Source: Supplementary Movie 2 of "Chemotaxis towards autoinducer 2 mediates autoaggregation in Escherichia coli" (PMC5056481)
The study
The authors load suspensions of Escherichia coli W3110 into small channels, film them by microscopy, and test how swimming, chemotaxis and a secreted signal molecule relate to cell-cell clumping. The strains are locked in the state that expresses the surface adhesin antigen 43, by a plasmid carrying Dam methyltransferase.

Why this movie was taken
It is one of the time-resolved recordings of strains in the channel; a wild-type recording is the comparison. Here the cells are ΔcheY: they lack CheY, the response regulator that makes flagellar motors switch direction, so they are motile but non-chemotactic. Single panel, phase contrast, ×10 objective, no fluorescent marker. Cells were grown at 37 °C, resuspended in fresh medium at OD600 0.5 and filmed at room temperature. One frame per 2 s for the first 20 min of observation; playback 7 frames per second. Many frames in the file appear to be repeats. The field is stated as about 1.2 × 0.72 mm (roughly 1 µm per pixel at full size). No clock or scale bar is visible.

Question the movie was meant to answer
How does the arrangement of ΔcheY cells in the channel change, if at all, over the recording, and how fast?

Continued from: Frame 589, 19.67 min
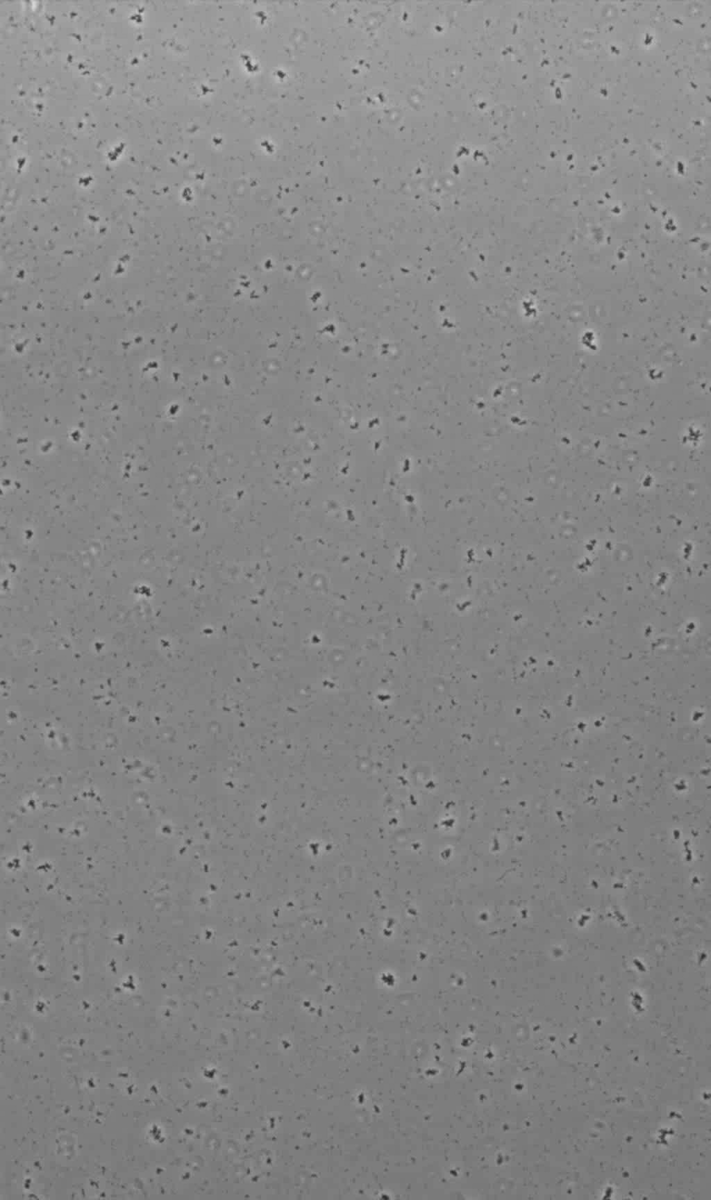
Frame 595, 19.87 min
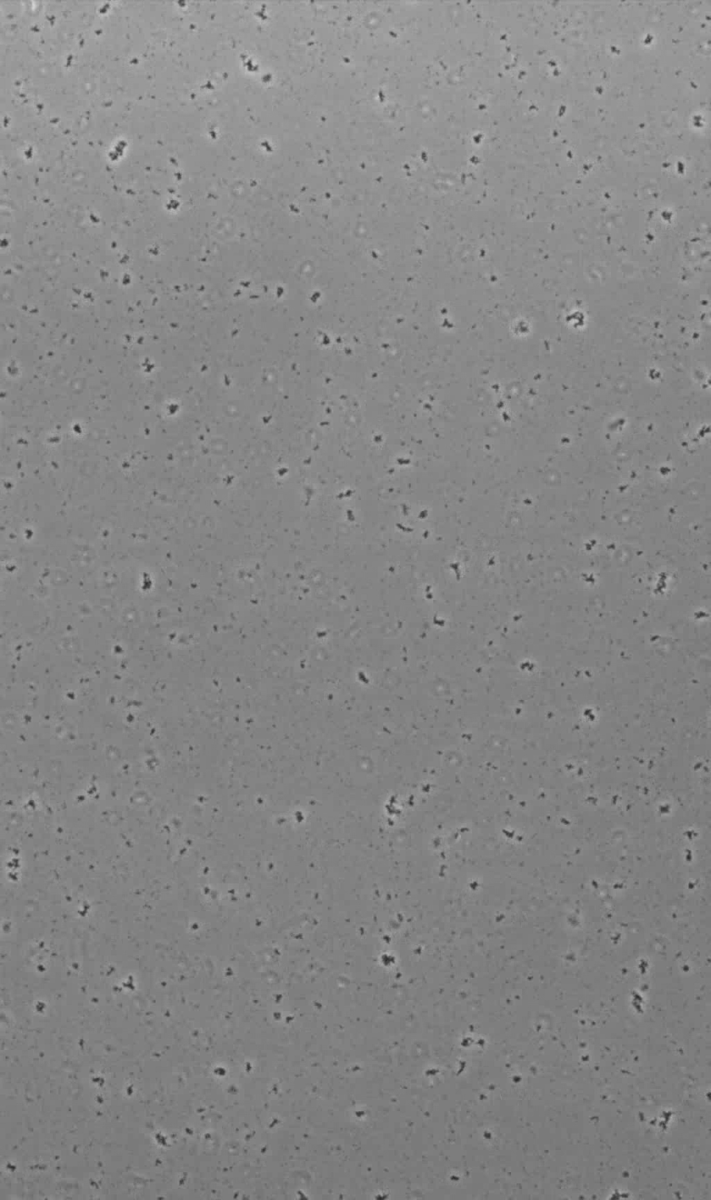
The cells' groups lose one anchorage and make one more local merger over these 12 s. The star-shaped group, fixed until now, comes loose within about 4 s: its main part draws together and shifts some 15 µm, leaving two small bodies where it lay. The mid-field group, already loose, creeps another 25 µm. Trapped flagella could pull such groups off the floor and away from their most firmly stuck cells, though the attachment itself is not visible.

Toward one side, a group stays put while an elongated neighbour swings in from about 40 µm, reaching some 20 µm by 4 s. The two then lie side by side before appearing as one branched group in the last frame. Antigen 43 could now be holding them, but a single frame cannot show that the contact lasts.

Nearer the wall-to-wall middle, an elongated group makes about a quarter turn within 8 s without leaving its place, as a clump tethered to the floor might. Two large haloed groups about 65 µm apart shift some 20–25 µm in opposite directions. One pales, probably leaving focus, and the other opens its outline. They do not join.

Single cells remain abundant. After almost 20 min, ΔcheY cells have formed only small, scattered, shifting clumps, as expected from encounters without steering.

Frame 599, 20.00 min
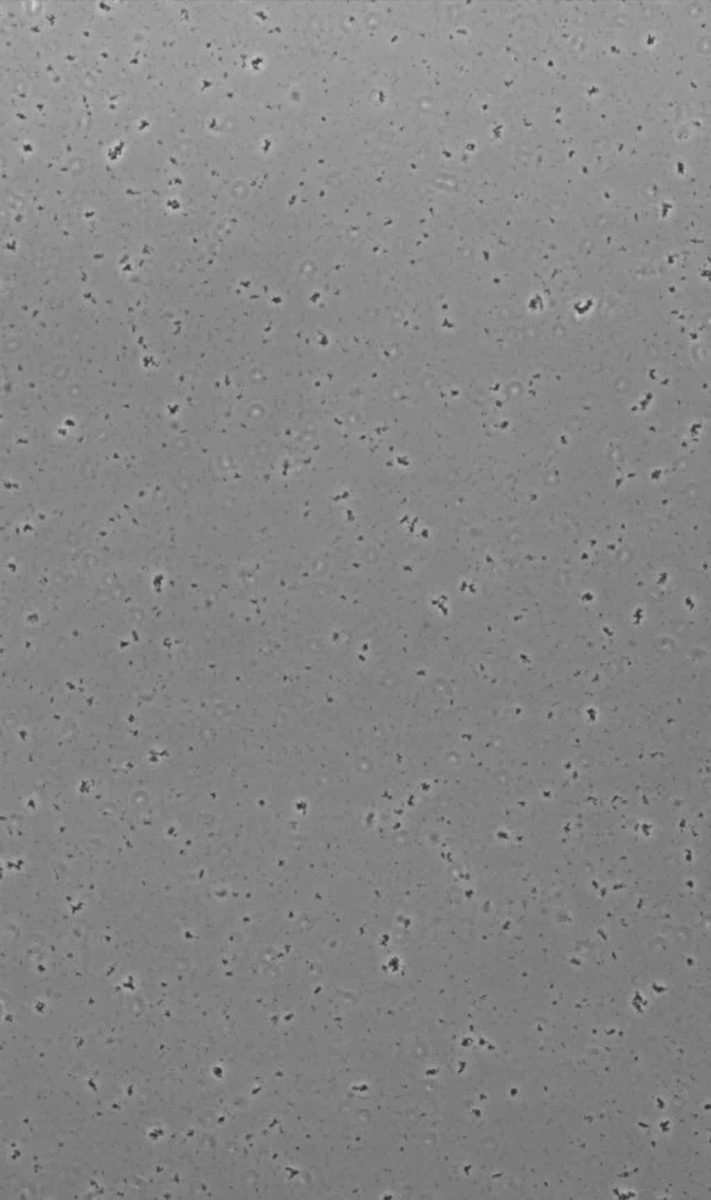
Over these final 8 s, the cells' groups both split and join, with too few events to compare the rates. Toward one side, a branched group, apparently the merger from my last note, opens within 2 s into two bodies that drift to about 40 µm apart. That contact therefore did not hold: its antigen 43 bonds probably gave way to flagellar pull, or the two groups only overlapped in depth. Nearer the middle, two bodies about 30 µm apart close in, touch by 4 s and end as one compact group, while a Y-shaped neighbour approaches but stays about 30 µm off.

The pale haloed group darkens again, supporting loss of focus rather than breakup. Its larger partner swings its curved outline round by about a quarter turn; they still have not joined.

After 20 min, the channel holds small scattered clumps among abundant single cells, without a dominant clump or depleted zone. Individual contacts are often reversible, yet average clump size has kept rising, so capture outweighs loss overall. In this recording, motility and adhesion give slow local clumping; the contribution of steering must be judged against wild type.

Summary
ΔcheY *E. coli* should swim smoothly but cannot steer. Flagella bring cells together by chance, and antigen 43 can hold those that touch. At 0 min the cells are almost all single or paired and evenly spread. Small compact groups appear everywhere from the first half-minute and are common by 2.5 min, too soon for division to explain. Clumps then grow slowly throughout: those covering at least 40 µm² number about 10 at 5 min, 75 at 12.7 min and 130 at 20 min, while detectable single-cell-sized bodies fall by about a quarter after 2.5 min. Groups join, open, turn and wander, while others stay anchored for minutes, probably to the channel floor, before some break or come loose. Trapped flagella probably drive much of this. Single cells remain abundant, and no dominant clump or depleted zone forms. Neither swimming tracks nor adhesin bonds are resolved. Settling may add to the early rise, and so may smooth swimmers lingering at surfaces, where residence is longest at low tumble bias (PMC12442700).

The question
The arrangement goes from an even suspension to many small, scattered clumps among remaining single cells. Area-weighted mean clump size rises from about 8 to 17 µm² by 5 min, 26 by 12.7 min and 34 by 20 min. After the first 5 min this is close to a steady 1 µm² per minute, with no plateau. Single-cell contrast stays nearly constant, so a focus change does not explain it. The movie answers clearly that ΔcheY cells clump locally without gathering into large aggregates within 20 min. The wild-type recording, measured the same way, reaches about 79 µm², with some clumps above 150 µm²; here sustained clumps of that size are absent. Wild type began with more detectable bodies, however, so the difference cannot be assigned to chemotaxis alone. The roles of motility and antigen 43 need non-motile and adhesin-free controls.

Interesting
1. Contacts often look reversible: a mid-field group held for about 9 min split near 14.9 min, and a branched merger near 19.87 min opened within seconds. Perhaps flagellar pull exceeds a few antigen 43 bonds, so breakage slows growth. Confidence is low to moderate, since overlap in depth mimics splitting. Test with fast confocal imaging of two-colour mixtures, and by stopping motors after clumps form.

2. Clumps become more mobile with time: about 60% at 5 min, but only about 25% near 20 min, sat where a clump lay one minute before. Their average drift is near zero and neighbours' steps are unrelated, which argues against bulk flow. Uncoordinated flagella may propel them. Confidence is high for independent movement, low for its cause; wild-type clumps show a similar trend. Test with paralysed-flagella cells already clumped.

3. Growth stays nearly constant although many single cells remain. Those cells may be poorly adhesive or poorly motile, or random capture may simply be slow. Confidence is low. Test with longer recordings at matched starting density, by staining antigen 43, and by tracking the cells left single.

